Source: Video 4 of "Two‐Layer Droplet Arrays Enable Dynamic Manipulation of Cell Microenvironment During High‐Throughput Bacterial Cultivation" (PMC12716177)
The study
The authors make arrays of 6784 agarose droplets (about 2 nL each) under oil on a glass plate patterned with hydrophilic spots 250 µm wide. Bacteria are enclosed in the gel, and a watery layer can be placed on top or sucked off to change the medium or drug. They test this for cultivation and antibiotic testing.

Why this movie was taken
It belongs to the basic description of cultivation in the droplets. The text cites it for Escherichia coli ATCC25922 (a strain carrying GFP), mixed into 1% agarose in Mueller Hinton broth, typically at OD600 0.01, and kept at 37 °C. The view appears to be brightfield only, so no fluorescent marker is shown and grey levels reflect how light passes through the sample. One field shows part of the array, 8 rows by 11 columns; each dark-rimmed circle is one droplet. No antibiotic is mentioned for this movie. There are 6 frames, with a printed clock running from 0 h to 10 h. Scale bar 500 µm.

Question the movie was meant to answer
What, if anything, changes inside the droplets during incubation, when can it be seen without a fluorescent label, and how does it compare between droplets?

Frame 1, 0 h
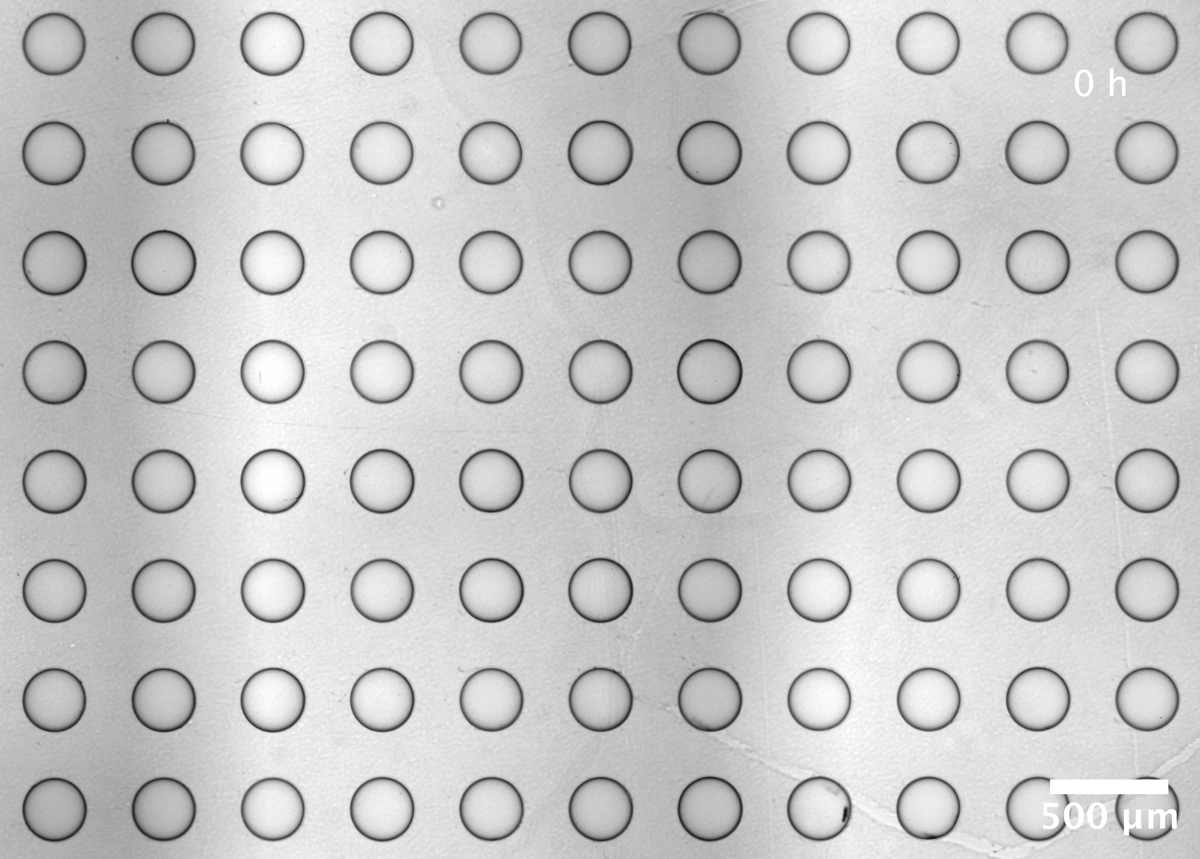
Each droplet is a closed culture chamber: about 2 nL of agarose gel soaked in Mueller Hinton broth, sitting on its hydrophilic spot with oil sealing it from its neighbours. E. coli in the gel live on that droplet's own sugars and amino acids, while oxygen can probably still enter through the oil. At OD600 0.01, roughly 8 million cells per mL, I would expect about 10 to 20 founder cells per droplet, varying by chance. Gel of this strength generally stops E. coli from swimming freely, so each founder's daughters should pile up beside it as a microcolony instead of clouding the droplet evenly. The movie asks when that biomass scatters enough light to be seen without GFP, and whether all droplets get there together.

At 0 h the population is still below detection. The droplet interiors are smooth and as clear as the surrounding field, with only a few isolated specks or scratches and no repeated grains that would mark colonies. Cells 1 to 2 µm long are too small and faint to resolve here, so clear droplets do not mean empty ones. The broad bands of shading cross droplets and background alike, so they come from illumination and not from differences in cell density.

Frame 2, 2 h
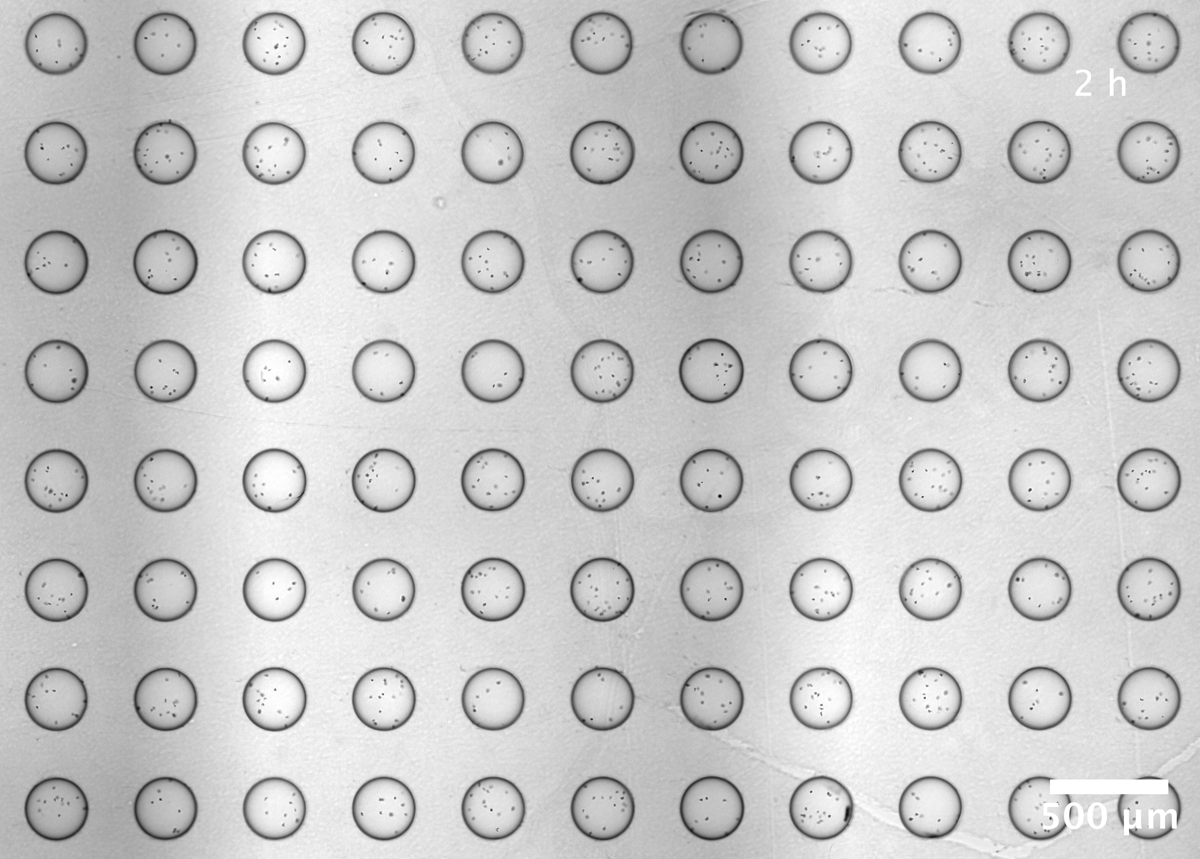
Single E. coli trapped in the gel have probably divided into compact microcolonies, already visible without GFP. Every droplet that can be judged, clear at 0 h, now holds separate dark grains, while the oil-covered glass between droplets gains none. The medium around the grains stays clear, which fits daughters being held beside their founder by the agarose rather than swimming away; a 1.5% agarose network has pores of roughly 200–400 nm, too small for the cells to move through (PMC10058504). Sharp and blurred grains share a droplet, so colonies probably sit at different depths.

About 5 to 17 grains can be counted per droplet, ten on average, with about the scatter that random loading would give. With a mean near ten, an empty droplet should be very rare, and none is seen. Neighbouring droplets therefore differ mainly in inoculum, not in whether they grow. At a 20-minute doubling time, two hours yields about 64 cells, a cluster only some 5 µm wide. The grains look about 12 µm wide, perhaps through blur, growth before the clock started, or founders that were already clumps. Some are clearly larger than others in the same droplet. Precipitate could also make specks; continued enlargement would argue for growth.

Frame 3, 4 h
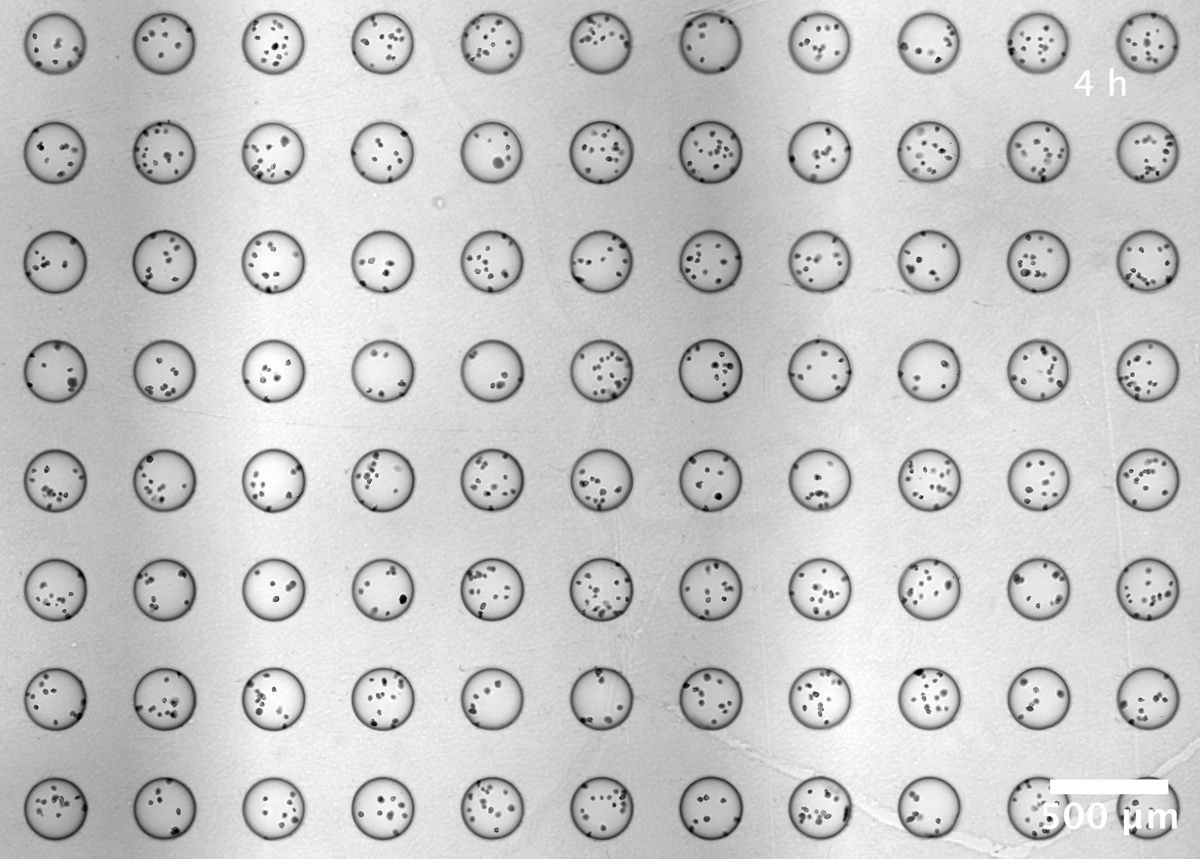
The E. coli microcolonies keep growing where they were founded. Essentially every colony sits where a grain stood at 2 h, now wider and darker, with no convincing new ones. This makes inert precipitate unlikely and suggests founders started growing within a similar window. The gel between colonies stays clear, so few cells seem to escape. About a quarter of colonies now touch or overlap a neighbour in this view, and irregular or elongated outlines suggest colonies pushing the agarose apart unevenly.

Typical width of an isolated colony doubles from about 12 to 24 µm, roughly an eightfold volume gain if shape is constant, while the light each colony blocks rises about 4.5-fold. That means at least two to three doublings in two hours. Six would be possible at top speed, but blur probably inflates the 2 h width, so these sizes cannot show whether growth has slowed. Slowing would make sense: broth in 2 nL usually supports only several thousand cells, perhaps a few hundred per colony, and oxygen may run short inside. Such numbers also imply flat or loosely packed colonies.

Crowded droplets still carry more total biomass: those with 13 or more founders block about 1.4 times as much light as those with 5 to 7, despite having about twice the founders. Isolated colonies in sparser droplets average about 10% wider, so sharing may be starting to matter.

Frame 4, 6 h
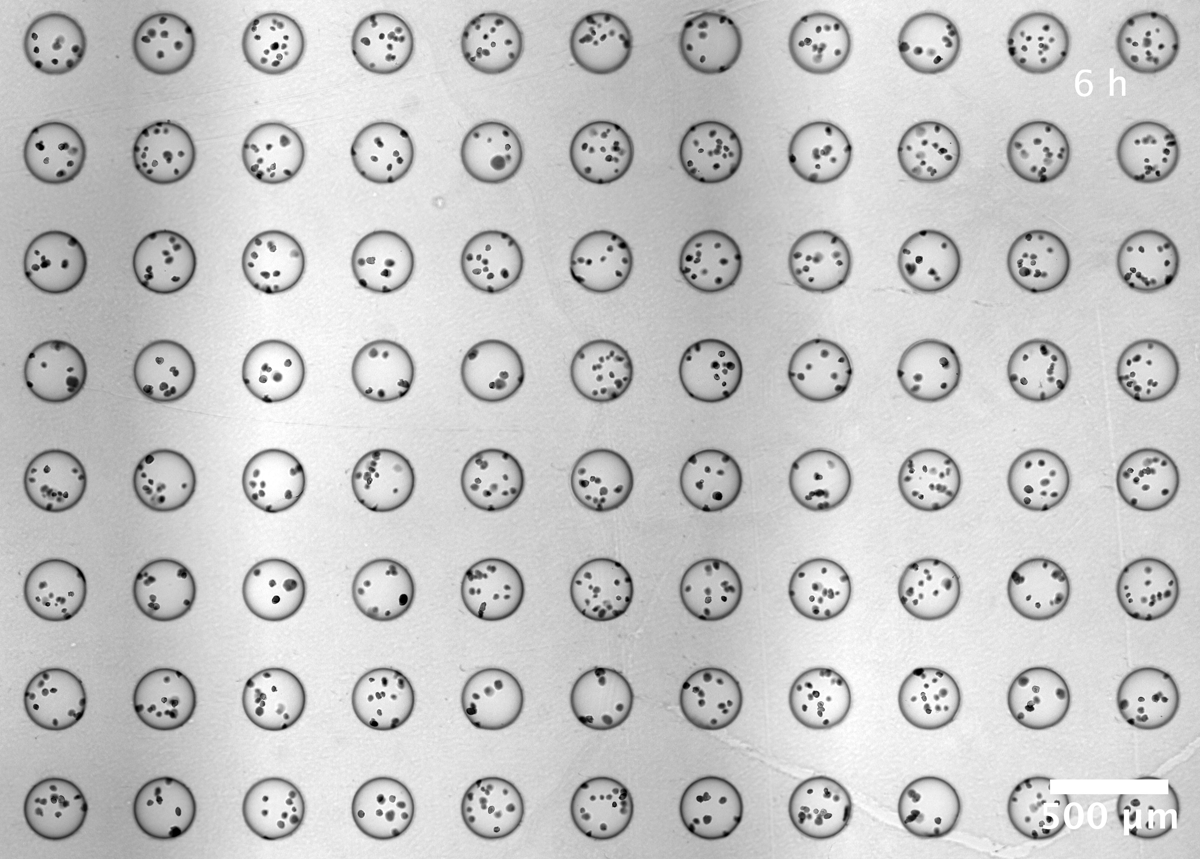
The E. coli colonies are still growing in place, but more slowly, and growth now depends more on how many founders share a droplet. An isolated colony gains about 20% in width from 4 to 6 h, less than one doubling of volume, with no clear new colonies. Crowded droplets slow most but have not stopped: the light blocked by all colonies together rises about 1.6-fold in droplets with 13 or more founders and about twofold in those with 5 to 7. As a result the droplets converge: the crowded ones now block only about 13% more light than the sparse ones. This fits a shared ration: each droplet's broth, and perhaps its oxygen, is divided among its founders. In other agarose beads, E. coli colony size also fell as inoculum rose, while total cells per bead stayed similar (PMC10058504).

In one droplet with five colonies, a touching pair has become a single patch some 50 µm across. Merging is not needed for great size, though: in another sparse droplet, a disc about 60 µm wide traces back to one grain that was already the largest there at 2 h. About four in ten colonies now touch or overlap a neighbour.

Some colonies are broad and pale, others narrow and dark. Bacteria in agarose often grow as lenses that split the gel, so these may be lenses seen face-on and edge-on, though focus also matters. The gel between colonies stays clear, so most daughters remain confined.

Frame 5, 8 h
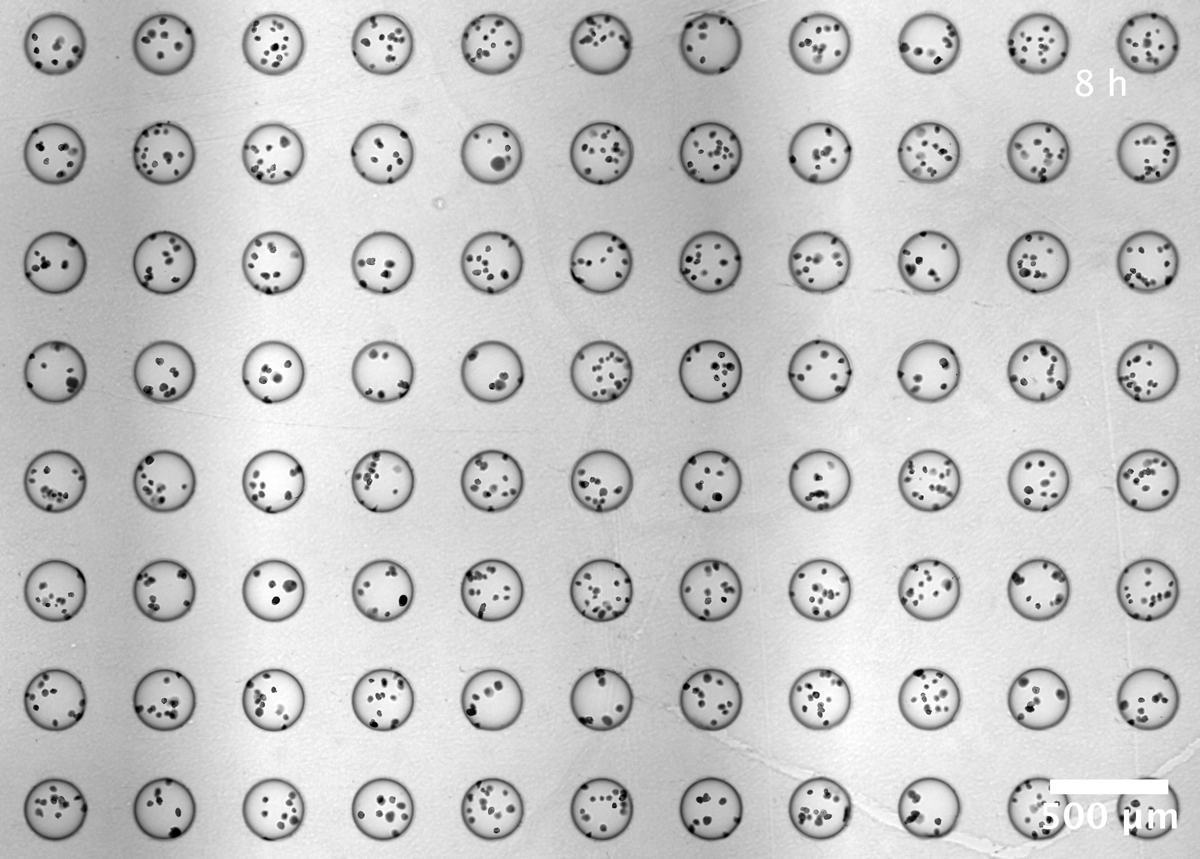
The E. coli colonies have essentially stopped expanding, so the population has probably entered stationary phase. From 6 to 8 h the typical isolated colony keeps its width, nearly all within about 5%, and touching neighbours merge no further. The plateau now includes sparse droplets, where the large patches still growing at 6 h also hold their size. Colonies do darken slightly, by about 6% in crowded droplets and 11% in the sparsest, while the droplet rims do not darken. That probably reflects a last small gain in thickness or packing, finishing later where fewer founders share the broth.

A shared, finite ration could explain this near-synchrony: a droplet with half as many founders needs only about one extra doubling to use up the same broth, a lag that 2 h sampling could mostly hide. Whatever the founder number, droplets now hold nearly the same total opacity, as expected if each spent the same ration. Oxygen shortage, accumulated waste or resistance from the gel could also contribute, and the images cannot separate them. Slow division or turnover inside colonies could go unseen, and the images do not show that the cells are alive.

No late colonies appear, the gel between colonies stays clear, and none visibly shrink or fade, so there is no sign of dispersal or widespread lysis.

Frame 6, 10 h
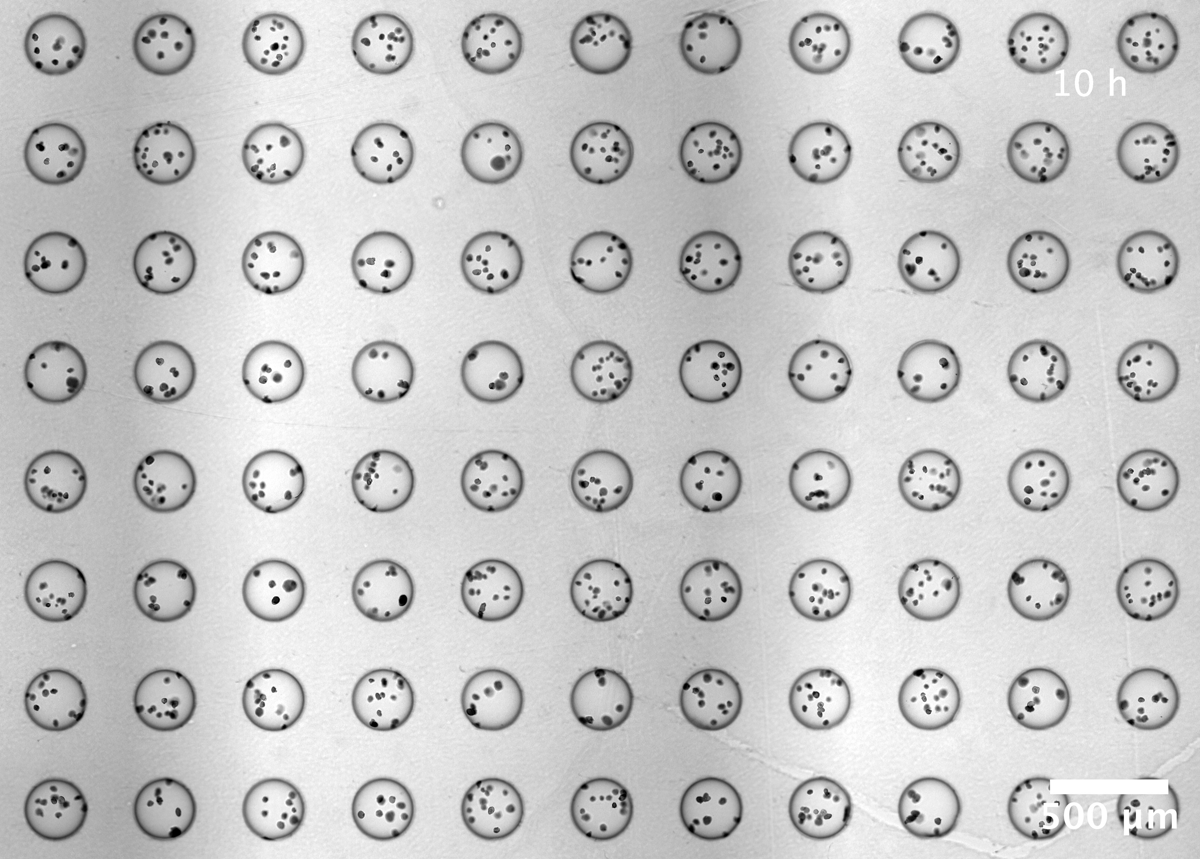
The E. coli colonies remain in arrest. From 8 to 10 h no colony clearly widens, merges, appears, fades or spreads into the gel, in sparse or crowded droplets, and even the slight darkening seen from 6 to 8 h has ended. A second interval without expansion strengthens the case for stationary phase over a brief pause. Drying is an unlikely cause: droplet outlines have narrowed by only about 2–3% since 0 h, mostly before growth stopped, and focus may explain part of that. A droplet pinned to its spot could still lose some height unseen from above.

Founder number has set colony size. Isolated colonies end at about 32 µm wide in droplets with up to nine founders and 28 µm in those with 13 or more. Total opacity is within about 7% between the sparsest and most crowded droplets, although founders differ about twofold. That is what splitting one fixed ration of broth predicts. Colonies within one droplet also differ, the largest isolated colony blocking about three times as much light as the smallest. Those ahead at 2 h are mostly still ahead, so early differences, such as lag or clumped founders, probably matter; depth and orientation may add to them.

Without a label, then, growth became visible between 0 and 2 h, slowed by 6 h and was essentially complete by 8 h. Adding fresh medium could test whether nutrients or wastes set the limit; these images cannot show viability.

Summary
Each agarose droplet works as a small batch culture: the gel holds E. coli daughters beside their founder, while all colonies in the droplet draw on one small volume of broth. At 0 h the founders are too small and sparse to see. By 2 h every droplet that can be judged holds separate dark grains, about ten on average, probably microcolonies because they enlarge at the same sites. Isolated colonies double in width from about 12 to 24 µm by 4 h and reach about 30 µm by 6 h, slowing most where founders are crowded, while about four in ten come to touch or overlap a neighbour. By 8 h expansion has essentially stopped, with only slight late darkening, strongest in sparse droplets, and 10 h looks the same, so the population has probably reached stationary phase. Droplets that began with different numbers of founders end with nearly the same total opacity, so a fixed ration per droplet is the likeliest brake. Nutrient exhaustion fits best, but low oxygen, waste or gel resistance could contribute. The gel between colonies stays clear throughout, showing no visible dispersal. The frames show colony extent and opacity, not viability or cell number.

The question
The movie clearly answers what changes and roughly when: droplets clear at 0 h contain discrete colonies at 2 h, so label-free detection becomes possible within that interval. Comparing 2 h with 6 h shows enlargement in place; 6, 8 and 10 h show the plateau. Between droplets, all that can be judged grow on a similar schedule. They differ in colony number, about 5 to 17, and in colony size: isolated colonies end near 32 µm wide with up to nine founders and 28 µm with 13 or more. Total opacity is higher in crowded droplets at 2 h but nearly equal at 8 and 10 h. Labels and a scratch obscure a few droplets, colonies at the rim are hard to count, and two-hour sampling hides exact onset and stopping times. No cell-free droplets are shown, so bacterial identity rests on sustained growth.

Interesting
1. Fewer founders give larger colonies and nearly constant total opacity, pointing to a shared limit per droplet. Confidence is fairly high that founder number matters, since isolated, unmerged colonies show it and E. coli in other agarose beads behaves likewise (PMC10058504); it is lower that nutrients are the limit. Test by replacing the medium at 8 h to see whether growth resumes, and whether crowded and sparse droplets gain equally.

2. Colonies look too bulky for the broth. About ten solid 30 µm spheres would hold over 100,000 cells, yet 2 nL of broth usually supports several thousand. Colonies may be flat lenses or loosely packed, or blur may widen them. I am fairly sure of the mismatch, not its cause. Confocal GFP stacks and plate counts from dissolved droplets would tell.

3. Colonies in the same droplet end at different sizes, and their order is largely set by 2 h: grains that are darker and larger then usually stay ahead. The largest, about 60 µm wide, grew from one grain already bigger than its neighbours. Founder lag or clumped founders fit best, though depth or orientation would also persist through the movie; confidence is moderate. Test with frequent single-cell imaging from loading and three-dimensional colony positions.

